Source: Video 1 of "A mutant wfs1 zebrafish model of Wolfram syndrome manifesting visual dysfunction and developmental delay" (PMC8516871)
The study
The authors characterise zebrafish lines homozygous for nonsense mutations in wfs1a or wfs1b, the two orthologues of human WFS1, which encodes the endoplasmic reticulum protein Wolframin and is mutated in Wolfram syndrome. They examine embryo development, nerve and motor function, eyes and fertility.

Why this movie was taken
It is part of the test of early motor behaviour. A dish of about 15 embryos, still inside their round chorions, was filmed for one minute through a stereomicroscope, with no stimulus described. Spontaneous coils (tail movements within the chorion) were counted per embryo. The age is probably 24 hours post-fertilisation (recordings were also made at 27). The three files probably show wild type (AB), wfs1a mutant and wfs1b mutant; this is the second and may be wfs1a, but no label confirms it. Single greyscale view, no fluorescent marker. The printed clock runs from 0 to 60.2 s. No scale bar.

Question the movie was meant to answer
How often do the embryos move spontaneously within their chorions during one minute, and does this differ between genotypes?

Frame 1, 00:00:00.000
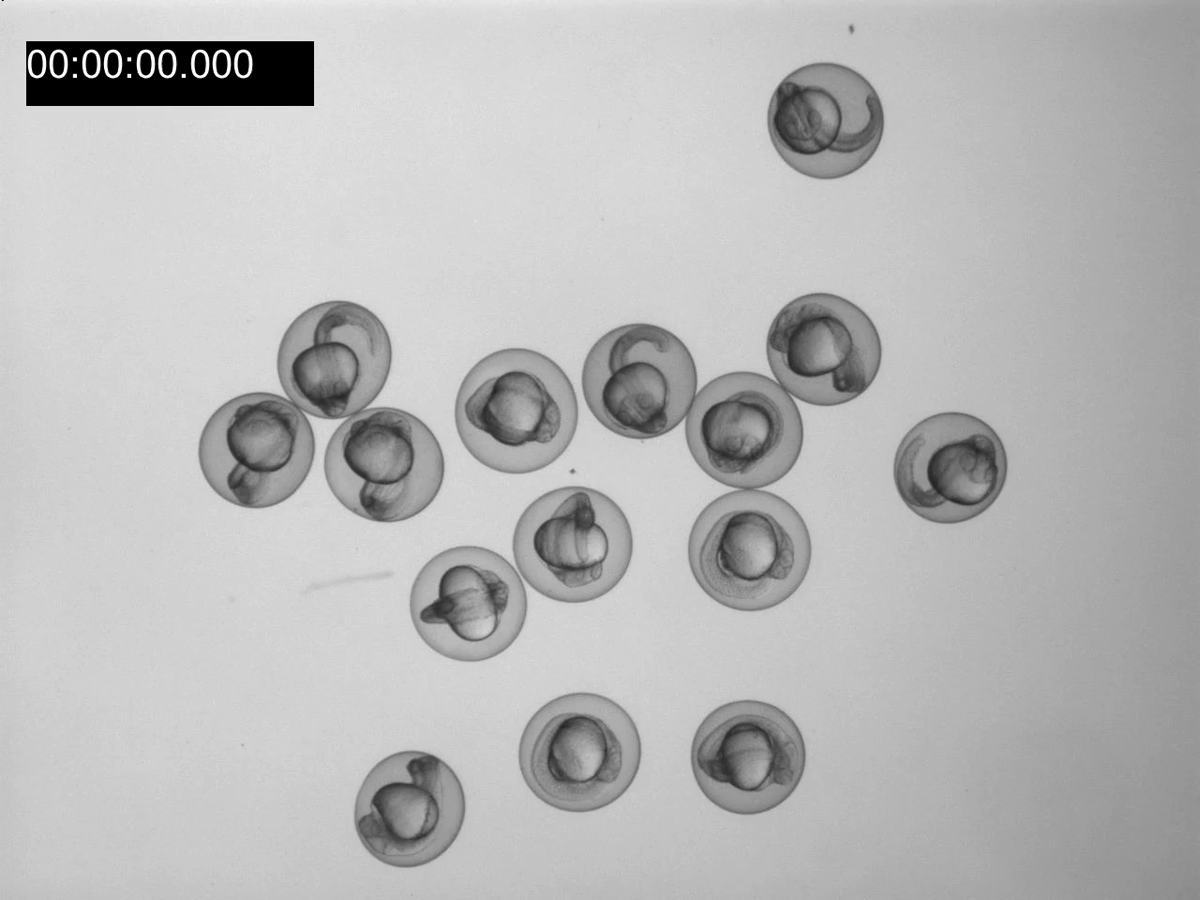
Each of the 15 zebrafish embryos here carries a young motor system that can bend its trunk and tail inside the chorion. The head and eyes wrap over the large yolk, which feeds the embryo, while the tail has lifted free and curves through the perivitelline fluid. Intact yolks, formed eyes, long tails and no obvious dark pigment fit the probable age of about 24 hours.

Work in other zebrafish shows that early coiling needs no sensory stimulus or input from the brain. Pacemaker-like spinal interneurons, coupled by gap junctions, depolarise periodically and recruit motor neurons on one side; these release acetylcholine onto the muscle, and that side of the trunk contracts. Coiling peaks at around 19 hours and then declines, so by one day brief coils should be separated by long pauses, and small age differences could alter the count.

Wolframin supports calcium handling and protein folding in the endoplasmic reticulum, so its loss could plausibly affect neuronal or muscle excitability. The coil count tests the output of this whole pathway, without locating a defect within it. For now the embryos look well formed, but a single frame cannot distinguish a tail curved at rest from one caught in mid-coil.

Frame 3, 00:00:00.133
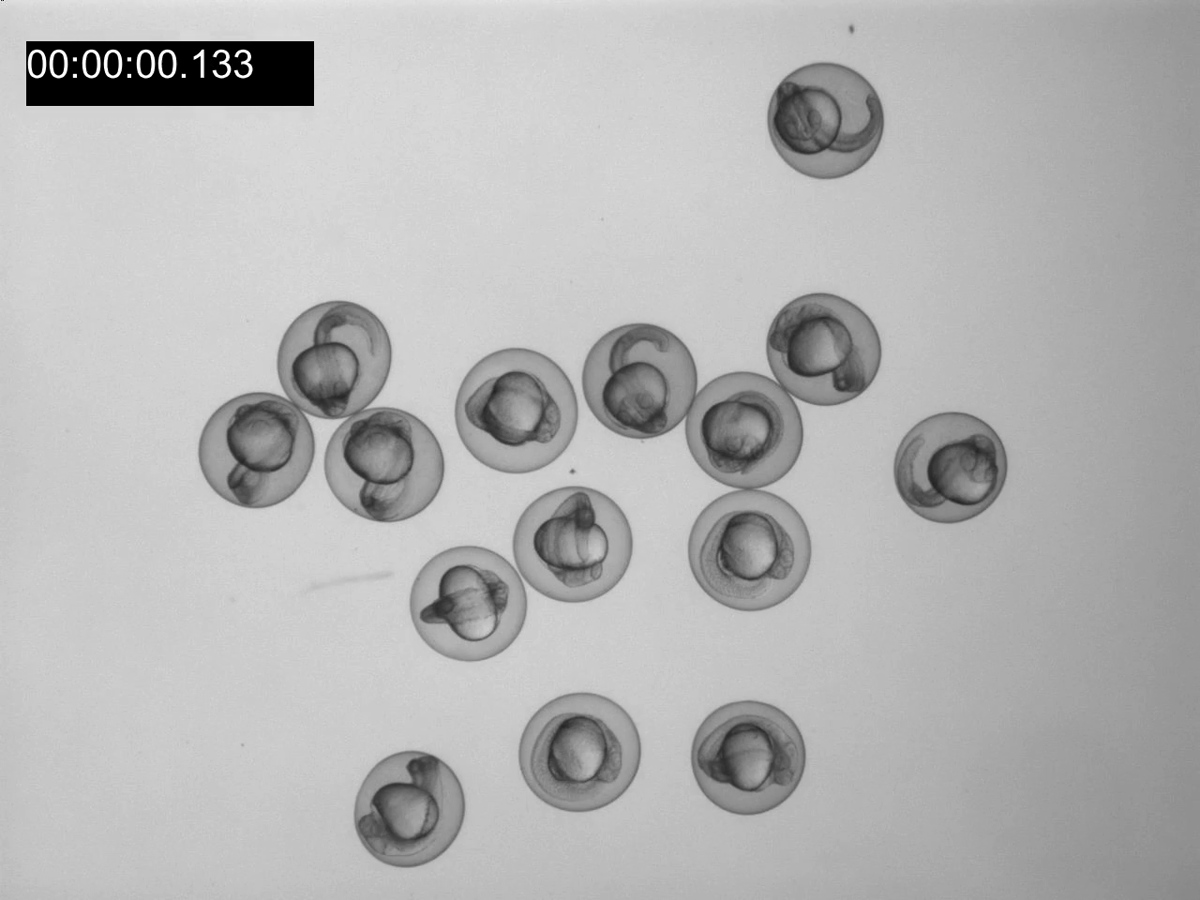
All 15 embryos are between coils: no trunk or tail shifts visibly over these 0.13 seconds, even in the embryos whose long tails arc freely through the perivitelline fluid. In other zebrafish of this age, a coil bends and relaxes within about a second, so a tail in full swing should have moved noticeably in this time. The curves left uncertain in the first frame are therefore most likely resting postures, set by the body's wrap around the yolk and the confines of the chorion, although a bend briefly held at its peak is not strictly excluded.

The spinal pacemaker cells are probably between bursts, leaving the trunk muscle relaxed. Because coils are brief and the pauses long, such a short stillness is expected in healthy embryos too, and says nothing yet about a Wolframin-related defect.

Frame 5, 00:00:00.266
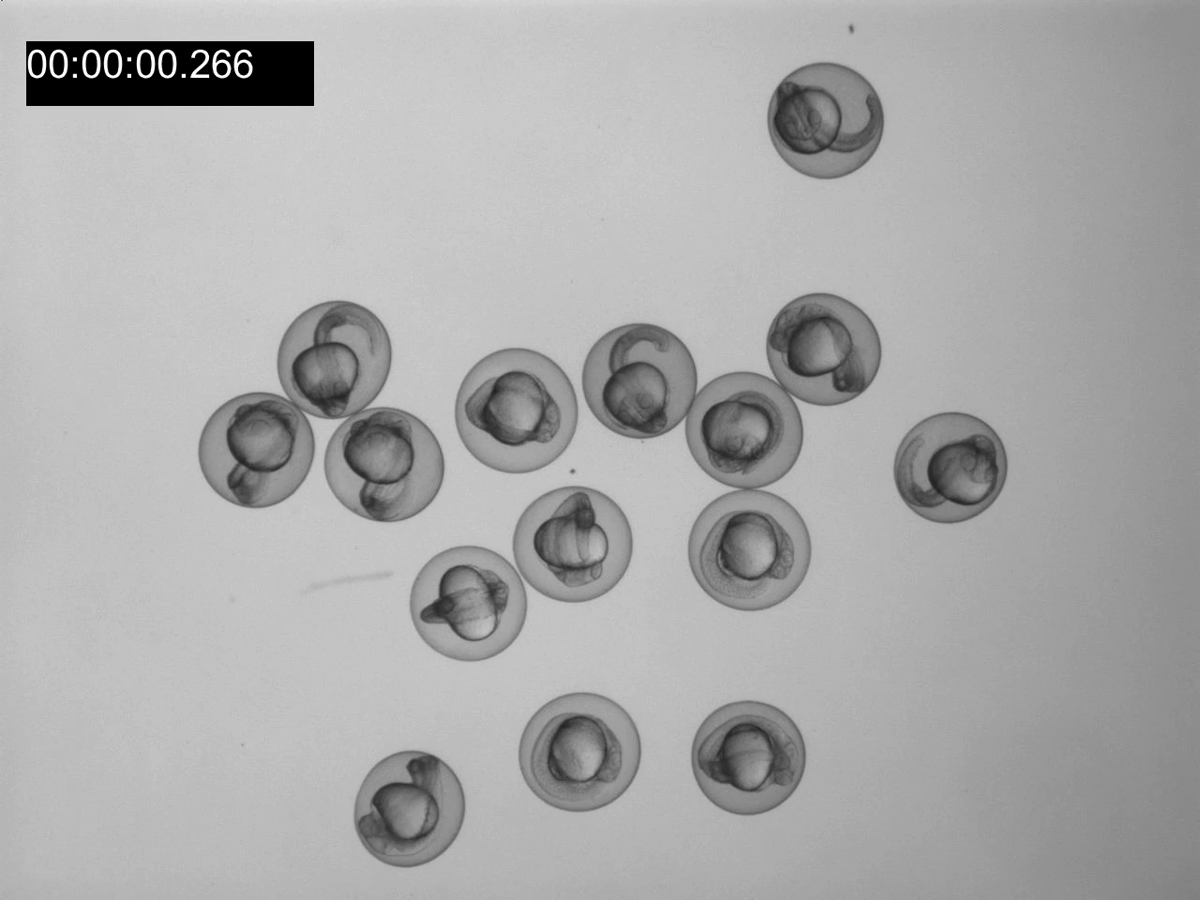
All 15 embryos remain between coils: every trunk and tail, including the long tails free in the perivitelline fluid, keeps the posture it had 0.13 seconds earlier. With the tails now unmoved for about 0.27 seconds, a bend held at its peak becomes a less likely explanation for their curves, which supports the earlier reading of relaxed muscle and resting shape.

The group's silence is still uninformative about Wolframin. If each embryo coiled about three times a minute, a plausible rate for one-day zebrafish, all 15 together would start fewer than one coil every second, so a quarter-second with none would be common. Each embryo's spinal circuit probably fires on its own schedule, and only the count over the full minute can show whether that rhythm is altered.

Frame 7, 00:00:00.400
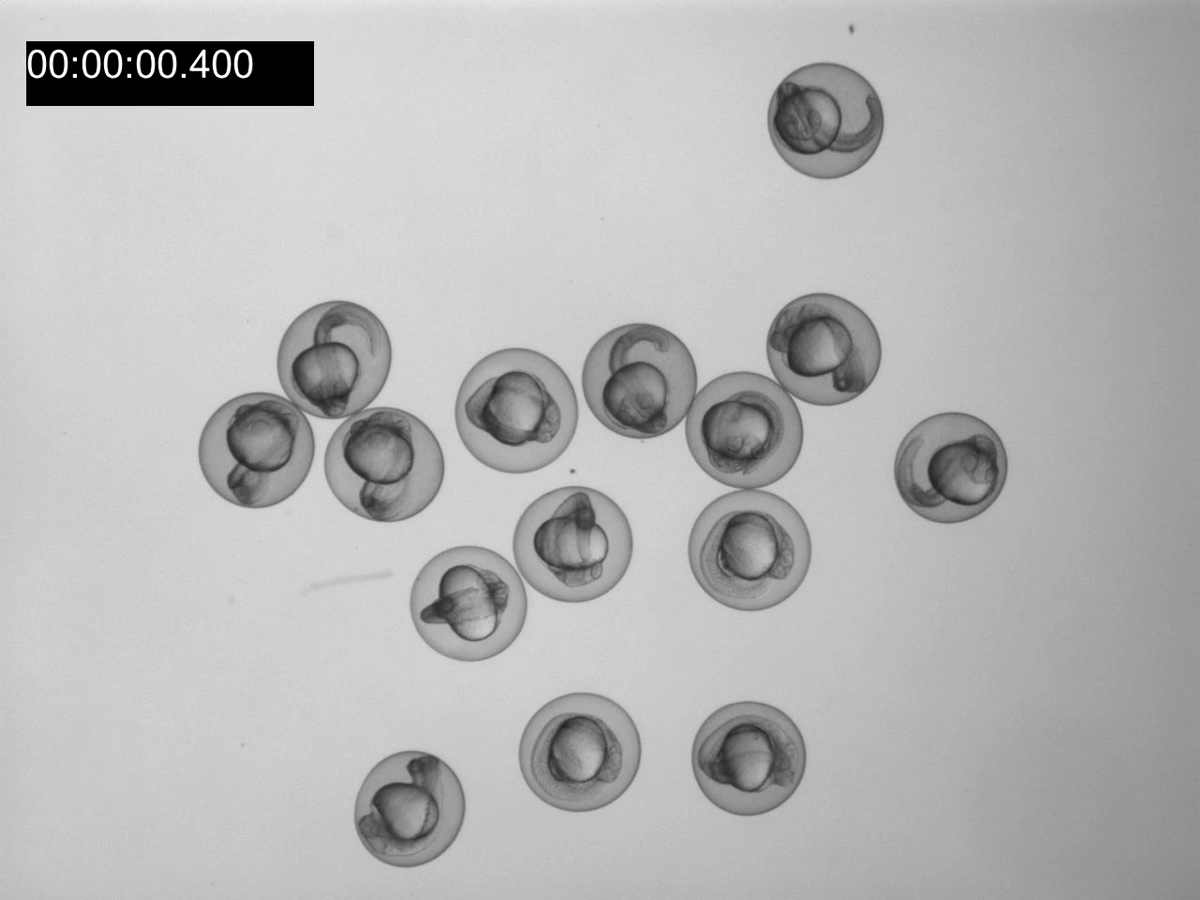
All 15 embryos are still between coils: trunks and tails hold their postures, and even the long tails arcing freely above or beside the yolk have not begun to bend. Their stillness now spans 0.4 seconds, a large part of a typical coil, which further favours resting shape over active contraction.

The spinal circuit is probably in the quiet phase of its cycle. Work in other zebrafish indicates that a persistent sodium current in the pacemaker-like interneurons helps drive their periodic depolarisations, so these cells can stay silent for seconds and then recruit the motor neurons abruptly. None of that electrical activity is visible here; only its muscle output would be. At the plausible rate assumed earlier, 0.4 seconds without a new coil among 15 embryos would still be more likely than not, so this pause gives no evidence for or against a motor defect.

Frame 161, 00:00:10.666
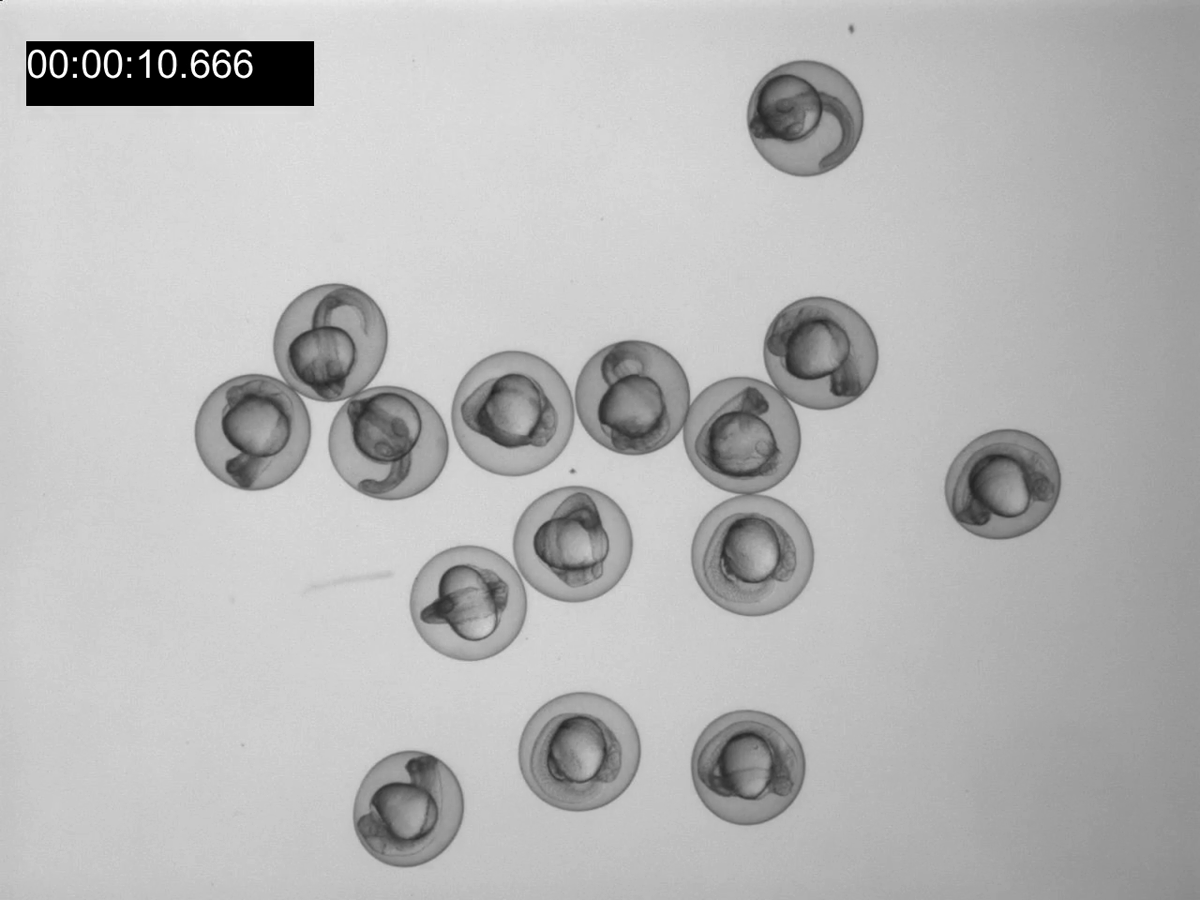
At least four embryos have coiled during these ten seconds, so their spinal circuits can drive muscle strongly enough to turn the body. An embryo in the row bends its tail at 1.7 s, one in the left-hand trio turns right around from 3.6 s, the embryo at the end of the row swings its tail at 6.8 s, and the isolated topmost embryo whips its free tail around at 8.4 s. The fast swings are mostly over within a second. The trio embryo swings again about 1.2 s after its first bend; other work describes paired "double coils" before swimming begins (PMC4179717), but the two sides cannot be told apart here.

The other isolated embryo, far to the side, also ends with a new posture, its long tail folded against the yolk, but it gets there by a smooth roll with its egg over about three seconds and no fast bend. This looks passive, probably an unbalanced egg settling. Around 9 to 10 s more than half the eggs also slide slowly, in different directions, while debris on the dish stays still, so a new position alone is poor evidence of a coil.

Four to six fast swings by 15 embryos is about two per embryo per minute, within the range expected for brief coils with long pauses. Without the other genotypes it cannot reveal any effect of Wolframin loss.

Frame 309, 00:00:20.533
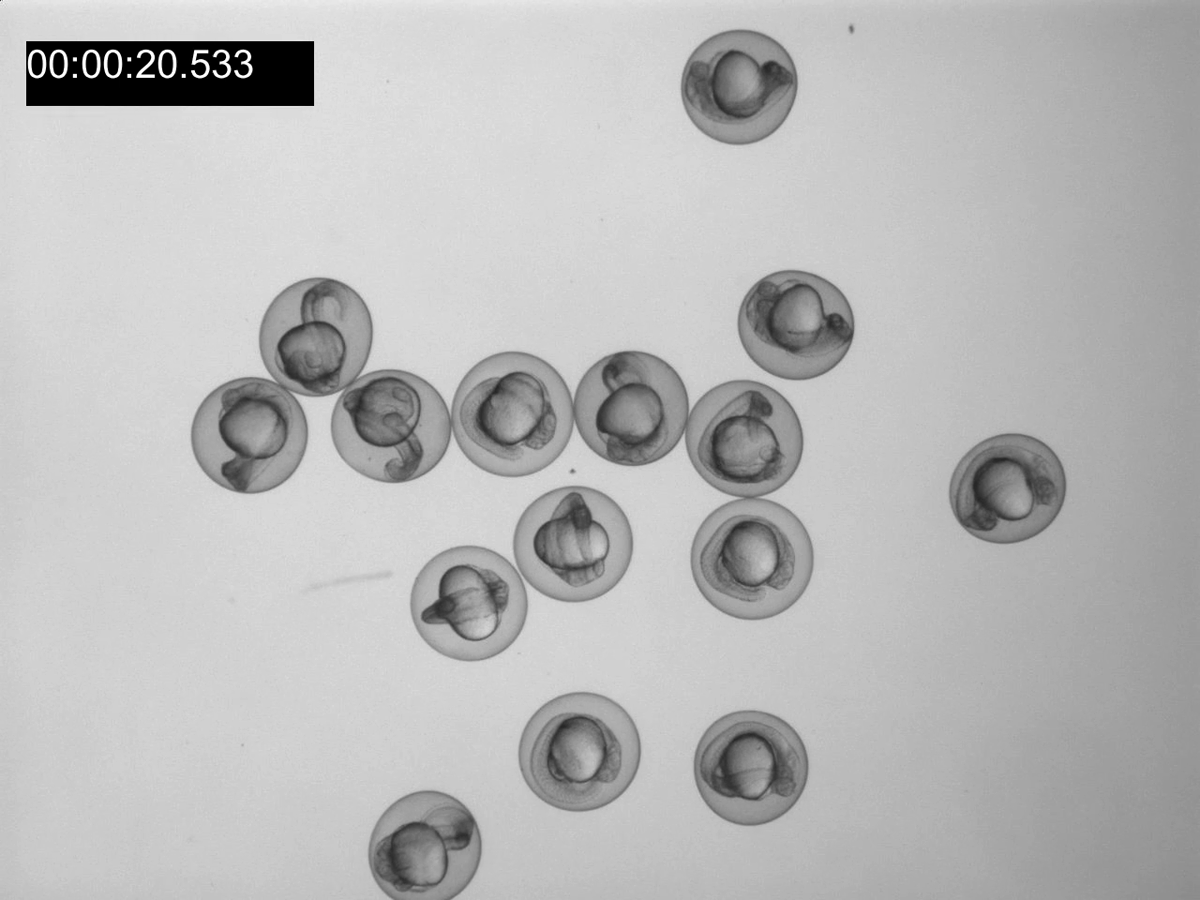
Six embryos coil once each in these ten seconds, so spontaneous drive from the spinal cord continues across the group. The lowest embryo swings its tail at 12.3 s and its egg then rolls. The embryo above the row coils at 13.6 s, and its egg drifts clear of the neighbour it was touching. At about 14.1 s two more coil almost together: one in the left-hand trio and one just below the row. The embryo below the end of the row follows at 17.4 s and one in the row at 20.0 s. Two of these turn inside chorions that hardly move, which passive pushing by neighbours cannot explain; their own trunk muscle probably levered them around inside the fluid. The one just below the row settles almost as it began, so its coil is easily missed by comparing postures.

The topmost embryo ends with its tail folded close to its yolk, but shows no fast bend. Its egg has rolled on for several seconds, by more than half its own diameter, and then slowed, so this is probably the passive sequel of its coil at 8.4 s rather than a new one.

Six coils is near what two or three random coils per embryo per minute would give. Several embryos, including two near the bottom, are in a long pause, which is not yet unusual.

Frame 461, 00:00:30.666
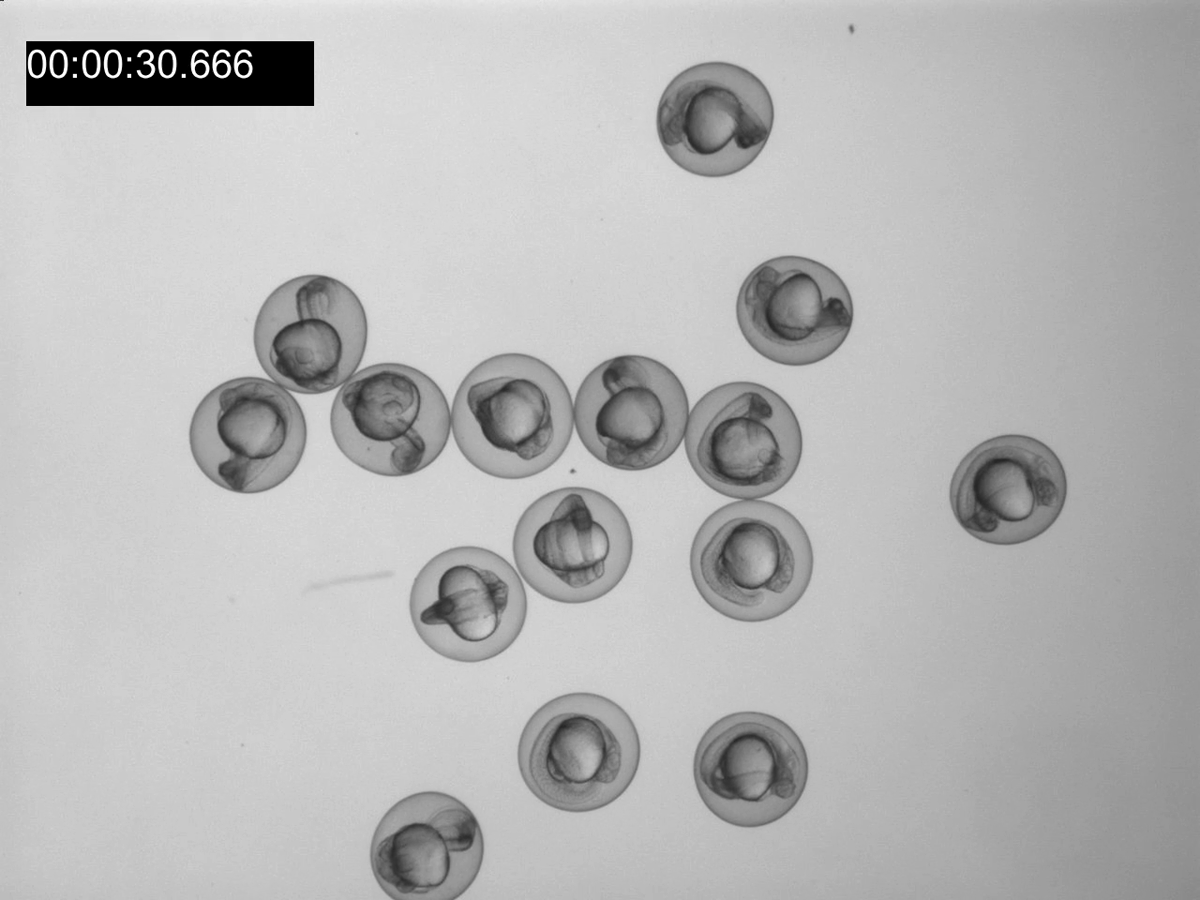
The group falls nearly silent: only two embryos coil in these ten seconds, and none in the last seven. An embryo in the row swings its tail at 22.1 s from along the yolk to a short fold on the side away from its head, while its chorion hardly moves; this is active bending inside the fluid. The topmost embryo coils at 23.8 s, its tail sweeping over the yolk, and its egg then slides for about five seconds, slowing smoothly, as a passively rolling egg would.

Other embryos, including those in the left-hand trio, shift only by slow drift and rolling of their eggs, without a fast bend, so their changed outlines are not evidence of new coils.

About five coils would be expected in ten seconds at two per embryo per minute, and two or fewer would turn up by chance in roughly one such interval in eight. The lull therefore fits independent circuits that happen to be in their pauses and need not mean fatigue. Six of the 15 have shown no clear coil in 30 seconds, about what the group's pace so far predicts, so this is not paralysis; weak twitches could be missed. Nothing here separates a Wolframin effect from normal variation.

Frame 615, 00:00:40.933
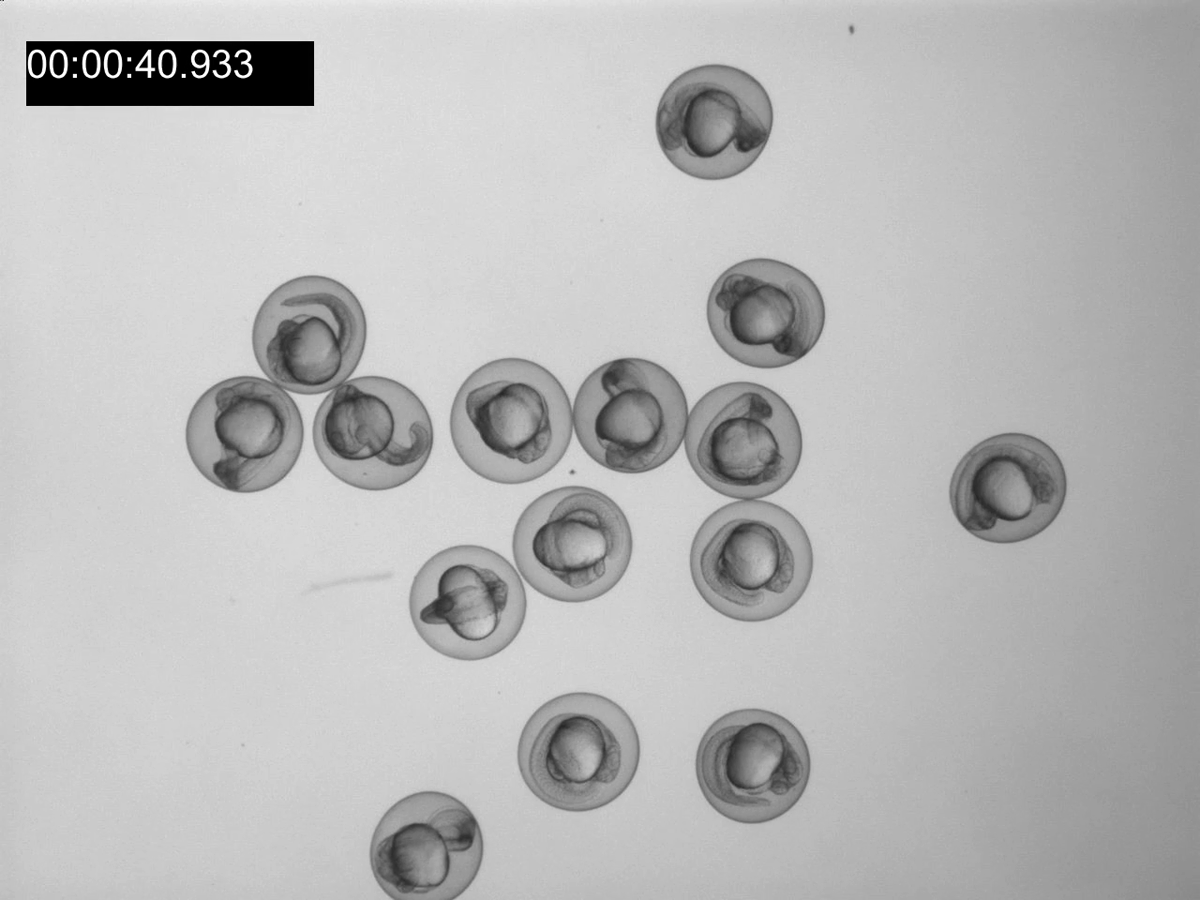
Coiling resumes strongly, with seven coils from six embryos, so the preceding lull was a pause and not a decline. One embryo of the left-hand trio coils at 31.8 s. Then four embryos in separate eggs begin to bend within about 0.4 s, from 36.4 to 36.8 s: the embryo above the row, one of the lower embryos, the top one of the trio and the one just below the row. The last turns inside a stationary chorion, so its own muscle did the work. The top trio embryo coils again at 39.8 s, leaving its tail arcing freely above the yolk, and the isolated embryo far to the side gives a small twitch at 39.7 s and relaxes back towards its former posture.

The near-simultaneous start is unlikely but possible by chance. A faint shared disturbance is an alternative, since zebrafish respond to touch from about 21 hours (PMC4179717), yet no jolt shows in the still embryos. The slow slide that carries a trio embryo clear of its neighbour in the row is passive.

About 19 coils have now started in 41 seconds, close to two per embryo per minute. This argues against general paralysis but cannot exclude a modest change in rate.

